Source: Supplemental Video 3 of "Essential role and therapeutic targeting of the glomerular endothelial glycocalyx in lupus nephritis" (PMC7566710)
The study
The authors use intravital multiphoton microscopy of the intact kidney in anaesthetised lupus-prone mice to study immune cells and the endothelial surface layer (glycocalyx) in glomeruli, and test what glycocalyx-degrading enzymes do.

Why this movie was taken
It is the post-treatment half of a pair; Video 2 shows the same glomerulus before treatment. The mouse is NZM.BAFFTg (NZM.2328 lupus background overexpressing BAFF), given intravenous hyaluronidase, which degrades hyaluronic acid; the matching still was taken 1 hour after injection. Injected antibodies label endogenous cells inside vessels: anti-CD44 (Alexa Fluor 488, green) and anti-CD3 (Alexa Fluor 594, red). Albumin-Alexa Fluor 594 labels plasma, also red, and can be taken up by circulating inflammatory cells. Proximal tubule cells show non-specific autofluorescence. Single panel, time-lapse, said to cover 30 min; the exact frame interval is uncertain, and no clock or scale bar is visible in the frames supplied.

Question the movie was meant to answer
After hyaluronidase, how many CD3 and CD44 double-positive cells are in this glomerulus, and how do they behave over time?

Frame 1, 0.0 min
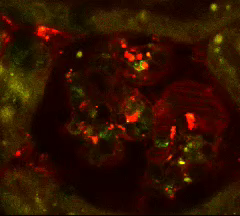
A glomerulus is being filmed in a living kidney: a tuft of capillary loops hangs in Bowman's space, with proximal tubules, visible by their autofluorescence, packed around it. Blood pressure drives filtrate across endothelium, basement membrane and podocytes, while most albumin stays in the plasma. The endothelium is coated by a glycocalyx containing hyaluronic acid, which CD44 on activated leukocytes can bind. In lupus, that bond may help T cells linger in the loops. Hyaluronidase has already been given, so the question is how many CD3/CD44 double-positive cells remain and whether they hold on.

The tuft is still perfused: plasma albumin fills a wide loop, where fine streaks probably mark blood cells rushing through during the scan. Bowman's space stays dark, so no gross albumin leak is evident. Leukocytes or their fragments have not been cleared. Compact bodies rich in CD3 or albumin signal cluster in several lobules, and CD44 appears as patches and partial rims. Overlap is limited to a few candidates, notably a cluster in one lobule and small bodies in the lobule below the wide loop. Because CD3 and albumin share a channel, some may be phagocytes that took up albumin. One frame cannot tell adherent cells from passing ones.

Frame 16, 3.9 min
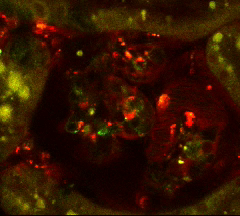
Leukocytes still crawl and hold on in this glomerulus despite hyaluronidase. A CD44-rimmed cell at the foot of the wide loop advances along its wall, covering about two and a half of its own diameters from 0.0 to 1.6 min. It draws alongside a CD3- or albumin-rich body that appears on the same wall by 0.5 min. Blood crosses the loop far faster, so the CD44 cell is crawling. It is lost from 1.8 min, and may have detached, gone behind its neighbour or left the optical section.

The neighbour stays attached while blood passes and creeps the same way, by a little under one diameter by 3.9 min. It stretches into a teardrop with the tail behind, then shortens the tail; shear on a tethered cell or slow crawling could both do this. With only faint CD44 specks, it is not a clear double-positive T cell and may be a phagocyte loaded with albumin.

In the uppermost lobule, the CD44-rimmed candidate persists but dims, and the bright body pressed against its rim is gone by 3.6 min. The focal plane drifts, so bodies that vanish and return, as in the central lobule, are not counted as departures.

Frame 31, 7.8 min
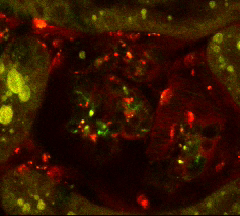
The glomerulus still holds individual leukocytes against ongoing flow, showing that some adhesion survives hyaluronidase. The CD3- or albumin-rich cell on the wide loop's wall has now stayed for about 7 min, edging only slightly further along. It goes from rounded to a flatter profile along the wall by 6.5 min, then stays elongated, as expected of an adherent cell spreading or deforming under shear, although a shifting focal plane could contribute. Its CD44 is still limited to specks, so it may hold on through integrins, which need no hyaluronic acid.

In the lobule below the loop, a CD44-outlined cell becomes clear by 5.2 min and remains at 7.8 min, although neighbouring bodies have returned to focus. It has probably arrived or moved into this section. CD3, like CD44, would label its surface, and its rim is little brighter in that channel than the surrounding plasma.

In the uppermost lobule, a CD3- or albumin-rich body caps the CD44-rimmed candidate until about 5.4 min; this is a different body from the one lost earlier from the rim's side. The CD44 rim then falls to a faint haze and stays dim through repeated depth shifts, so the cell has probably left. In the central lobule, CD44 and CD3/albumin signals persist mostly side by side, which may mean neighbouring cells rather than one double-positive cell.

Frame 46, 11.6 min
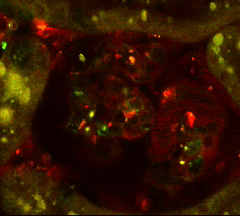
The glomerulus keeps its stationary leukocytes while blood still streaks through the wide loop, so this interval shows retention more than clearance. The cell on that loop's wall, now held for about 11 min, stays elongated until 9.1 min, then rounds up, with a short process toward the neighbouring lobule at 10.3–10.9 min. It may be contracting or repolarising without letting go, though the focal plane shifts at the same time. Slight CD44 overlap makes it a better double-positive candidate than I judged earlier, but still not a secure one.

In the lobule below, the CD44-outlined cell remains, as do tiny dual-signal bodies; these could be fragments or autofluorescent granules. CD3- or albumin-rich bodies in the loop and central lobule vanish and return with focus, so they probably never left.

Outside the tuft, a CD44-bright cell appears beside a tubule by 8.3 min and is nearly stationary from 9.1 min, probably arrested in a peritubular capillary. Without the matching pre-treatment movie, none of this measures hyaluronidase's effect.

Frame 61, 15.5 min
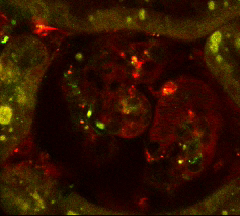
The glomerulus is still gaining leukocytes while keeping those already attached. In the uppermost lobule, a second CD3- or albumin-rich body joins the existing cluster at 14.0 min and stays through 15.5 min at more than one focal depth, so it probably arrested there. It lies against a body with mixed CD44 and CD3/albumin signal, which could be two touching cells rather than one double-positive T cell.

The cell on the wide loop's wall has now held for about 15 min, though not in exactly one place: it has crept more than one and a half of its diameters since 0.8 min, mostly early on. Its profile alternates between rounded and hollow-looking and flat as the focal plane shifts, so part of the spreading and rounding I described earlier was probably different slices through one cell.

At the lower edge of that loop, a round body that excludes plasma becomes clear by 14.2 min and remains, with CD3/albumin fragments at its border by 15.0 min. It may be an unlabelled leukocyte, or a resident cell entering focus.

The CD44-outlined cell in the lower lobule persists, its rim still little brighter than plasma in the CD3/albumin channel.

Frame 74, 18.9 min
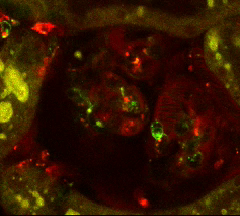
The glomerulus exchanges cells here: a long-held leukocyte leaves, and another crawls along the same capillary wall. The CD3- or albumin-rich cell on the wide loop stays until 17.6 min, then is absent from 17.8 min onward. Sections from 17.8 to 18.4 min match earlier ones in which it was present, so it probably let go after about 17 min, within one frame interval; why is unclear.

At the loop's lower edge, a CD44-bright cell appears by 16.6 min, curved around CD3/albumin-rich material. It changes shape on the spot, then advances from about 17.8 min, gaining about one cell length along the wall by 18.9 min, far slower than blood flow, so it is probably crawling. Its brightest CD44 lies at the rear; in other migrating leukocytes CD44 concentrates in that trailing uropod. Most of the CD3/albumin-rich fragments lag behind, so they probably belong to a neighbour or debris, weakening its case as a double-positive T cell.

The uppermost cluster and the lower lobule's CD44-outlined cell persist, so adhesion continues elsewhere.

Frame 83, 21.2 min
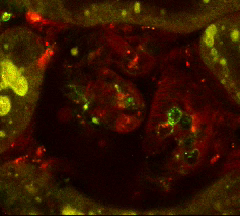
The crawling CD44-bright leukocyte keeps moving under its own power, now leaving the edge of the wide loop for its interior. It covers nearly two of its own diameters in 2.3 min, moving steadily until about 20.7 min and then slowing almost to a stop against a plasma-excluding round body with faint CD44. Contact in this section need not mean true adhesion between them.

From 20.2 min its body is a rounded CD44 rim, trailing a thin CD44-rich tail, probably a stretched uropod or retraction fibres still stuck to the wall. The CD3/albumin-rich fragments follow along that tail, so I was too quick to assign them to debris or a neighbour: they may be membrane it drags, or a second cell behind it. Its rim, where CD3 would sit, is barely brighter than plasma in that channel. Neutrophils, monocytes and CD4 T cells all crawl in glomerular capillaries (PMC5821889), so it need not be a T cell.

At 20.9 min a few small CD3- or albumin-rich bodies show briefly along the loop's upper wall. The uppermost cluster and lower lobule's CD44-outlined cell stay put; brightening outside the tuft is probably focus.

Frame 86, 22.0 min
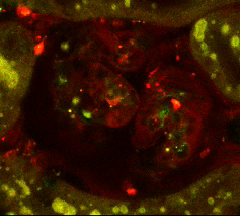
The glomerulus now shows a cluster of CD3- or albumin-rich bodies along the upper wall of the wide loop, where only one cell had held before and then left a bare wall. By 21.7 min several compact bodies line it, and they remain at 22.0 min. The tuft is sliding and changing depth, but a long-standing bright body beside the crawling CD44 cell serves as a local depth marker. Earlier sections that cut this marker well, up to 17.6 min, carried one large body on that wall; at 22.0 min there are four or more small ones. Newly arrested cells or fragments are therefore more likely than residents coming into view, though tilting of the tuft could contribute. None has a clear CD44 rim, so they add no secure double-positive T cells; they may be T cells with little CD44 or phagocytes holding albumin.

The crawling cell has barely advanced. Its CD44 rim becomes a dim, filled patch by 22.0 min, as expected if the section now grazes its surface, and its thin tail is still attached. It may have paused. A thin CD44 streak appears above the marker body at 22.0 min.

The lower lobule's CD44-outlined cell and the uppermost cluster hold their places at this new depth, supporting continued adhesion.

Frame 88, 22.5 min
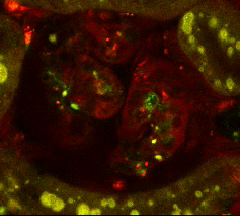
The glomerulus shows little true cell traffic here; the optical section moves through depth and samples different parts of the same leukocytes. The CD44-bright crawling cell stays at the same site in the tuft, but its dim patch becomes a complete rim around a dark interior at 22.2 min, which supports a section passing from its surface toward its middle. Its CD44 is therefore on the membrane. CD3 would sit there too, yet the rim is no brighter in that channel than the plasma around it. It has probably paused, though half a minute is short.

The CD3- or albumin-rich bodies along the loop's upper wall vanish at 22.2 min and partly return at 22.5 min, as expected of attached bodies. The lower lobule's CD44-outlined cell dims, which I would not count as departure.

At that lobule's tip, CD3/albumin-rich specks surround a CD44 patch at 22.5 min. The same group has come into view at the same site repeatedly since 0.0 min, so it is a resident and not an arrival. It remains a weak double-positive candidate: it could equally be a phagocyte, touching cells or fragments.

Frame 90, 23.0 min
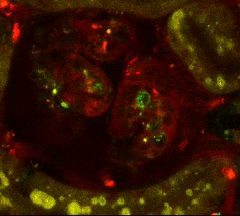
The glomerulus keeps its leukocytes in place while breathing or pulsation probably moves the tuft. The crawling CD44-bright cell fades to a blur at 22.8 min and regains its full rim by 23.0 min, without moving relative to the CD3- or albumin-rich body beside it or the dual-signal granules below. Its pause therefore now looks real, and it still grips despite blood streaking past. Its rim again shows no CD3/albumin-channel signal above plasma, so it remains a CD44-positive leukocyte rather than a secure double-positive T cell.

The lower lobule's CD44-outlined cell sharpens around its dark interior, confirming that its earlier dimming was a matter of depth. The double-positive candidate at that lobule's tip is absent at 22.8 and 23.0 min. Because the dual-signal body beside it also fades, and the same group has often come and gone at this site, it has only left focus. The thin CD44 streak above the paused cell's neighbour, seen at 22.0 min, returns at the same place at 22.8 min, so it is more likely the edge of a cell held at another depth than a passing one. The bodies on the loop's upper wall also remain.

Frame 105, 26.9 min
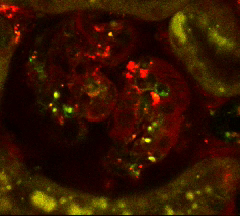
The glomerulus turns out to hold a second CD44-bright leukocyte. By 23.8 min it shows a round rim and a thin CD44-rich tail running toward CD3- or albumin-rich material, beside the bright body next to the paused cell. The streak seen earlier at that site was therefore probably its edge. Earlier sections that cut that bright body equally well, up to 17.6 min, showed no such cell, so it has probably arrived since. It stays there through 26.9 min, its rim shrinking and widening with depth, and the tail is still visible at the end. A tail lasting 3 min suggests a tethered or slowly migrating cell. Its rim is only slightly brighter than plasma in the CD3/albumin channel, beside a bright neighbour, so CD3 is not established.

The paused CD44 cell disappears at 24.3 min, returns in place by 24.8 min and dims again from 26.4 min, so depth explains its fading better than detachment.

The resident double-positive candidate at the lower lobule's tip returns at 25.6–26.9 min, but its CD3/albumin specks mostly surround the CD44. In the leftmost lobule, a dual-signal body again shows a CD44 border at 26.4 min, as it has in many sections since 0.3 min. It is a closer match, though an autofluorescent granule against a CD44 cell could look the same.

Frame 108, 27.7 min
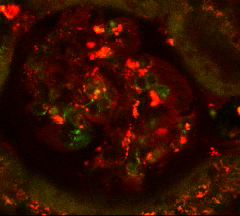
The glomerulus reveals more resident leukocytes as the section shifts depth, most sharply between 27.2 and 27.4 min. A simultaneous influx is unlikely: tubular autofluorescent granules fade just as CD3- or albumin-rich bodies brighten along several capillary walls.

At the site of the tailed CD44 cell, two faint CD44 rims with dark interiors now lie beside a CD44-filled patch. These are probably three touching cells, so part of the "tail" I described may have been a neighbour's edge. Below the leftmost lobule, a broad, speckled CD44 patch without matching CD3 suggests a membrane cut face-on.

I must weaken the leftmost double-positive candidate: its dual-signal granule fades while CD44 remains nearby, as expected of separate structures. The lower lobule's tip likewise shows mostly CD44. In the central lobule, a small overlap persists at 27.4–27.7 min, but touching cells remain possible.

Tubule cells show CD3/albumin-channel puncta at this depth, probably endocytosed albumin.

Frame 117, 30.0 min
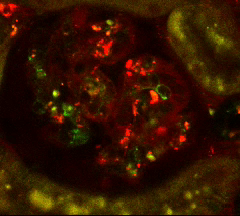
The glomerulus ends the movie still holding CD44-positive leukocytes against flow, but with few convincing double-positive T cells. In the wide loop, the CD44-filled patch opens into a rim around a dark interior at 28.4–28.7 min, closes again at 29.0 min and shows the rim from 29.2 to 30.0 min, with a thin CD44-rich tail running from its edge. The patch was therefore the tailed cell's surface, and I was wrong to suspect that the tail was mostly a neighbour's edge. CD44 is brightest at parts of the rim, including beside the CD3- or albumin-rich neighbour, which stays a separate body. The rim is also about 1.2–1.6 times brighter than outside plasma in the CD3/albumin channel, which makes this cell a weak double-positive candidate, although light from the bright neighbour could account for it. The cell does not advance, so it is probably tethered or paused.

Compact dual-signal bodies brighten in the leftmost and lower lobules as autofluorescent tubular granules appear. They are smaller than the rimmed cell and could be fragments or autofluorescence as easily as T cells. Adhesion thus persists after hyaluronidase, perhaps through integrins or residual hyaluronic acid. In mice without lupus, hyaluronidase did not change monocyte or neutrophil retention in glomeruli (PMC10909409), so cells like these may never have depended on it.

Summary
A glomerulus must hold blood at filtration pressure in narrow capillaries. In lupus, leukocytes can lodge there, partly through CD44 binding hyaluronic acid in the glycocalyx. About an hour after hyaluronidase, this glomerulus stays perfused and still retains leukocytes. A CD44-rimmed cell crawls about two and a half diameters along the wide loop's wall by 1.6 min and is then lost. A CD3- or albumin-rich cell holds on that wall from 0.5 to 17.6 min, creeping nearly two diameters, and is gone at 17.8 min in sections matched for depth, so it probably let go. The uppermost lobule's CD44-rimmed candidate fades by about 5.4 min, and another body joins that lobule at 14.0 min. From 17.8 to about 20.7 min a CD44-bright cell crawls along and into the wide loop, then pauses. From 20.9–21.7 min a cluster of CD3- or albumin-rich bodies forms on the loop's upper wall, and a second, tailed CD44 cell is clear by 23.8 min and stays to 30.0 min; both probably arrived. The further jump in visible bodies at 27.2–27.4 min follows a change in depth.

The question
The movie answers this partly. I count no secure CD3/CD44 double-positive cell, and about five candidates: the uppermost lobule (0.0–5.2 min), the lower lobule's tip (repeatedly, 0.0–30.0 min), the leftmost lobule (repeatedly from 0.3 min), the central lobule (27.4–27.7 min) and, weakly, the tailed cell (29.2–30.0 min). Most stay in place and come and go with focus; only the uppermost probably left. CD3 should label the membrane like CD44, yet the crawling cell's rim shows almost no CD3/albumin signal above plasma. Albumin shares CD3's channel, and touching cells can mimic overlap, so the count is uncertain. In Video 2, before treatment, CD44-rimmed cells are plainly commoner: the same ring count gives about 4.0 per section against 0.6 afterwards, and more before treatment at every threshold tried. That agrees with the authors' reported reduction. However, the count already falls from 5.6 to 2.0 within Video 2, and depth, label and display differ, so this pair alone cannot assign the whole fall to hyaluronidase.

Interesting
First, a CD44-bright cell crawls about one cell length between 17.8 and 18.9 min, then nearly two diameters by 21.2 min, trailing a thin CD44-rich tail. It may be a patrolling monocyte, neutrophil or T cell, all of which crawl in glomeruli (PMC5821889). In mice without lupus, hyaluronidase left monocyte and neutrophil retention unchanged (PMC10909409), which would fit a non-T cell. I am fairly sure of the crawling and unsure of the identity; Ly6G, CD115 or T-cell reporters, with integrin blockade, would test both.

Second, CD44-rimmed cells repeatedly lie against CD3- or albumin-rich bodies (0.5–1.6 and 23.0–30.0 min). This could be cell interaction, uptake of fragments or crowding. Confidence is low; a spectrally separate albumin dye and fast z-stacks would show whether the contacts are real and lasting.

Third, the wide loop's upper wall loses its single long-held cell at 17.8 min and carries four or more small CD3- or albumin-rich bodies from about 21.7 min, in sections where a nearby fixed body is equally sharp. This suggests new arrest on one stretch of wall despite hyaluronidase, by leukocytes, platelets or fragments. Confidence is moderate, because the tuft also shifted and could have tilted. Fast z-stacks with CD41 and T-cell reporters would separate arrival from focus and identify the bodies.

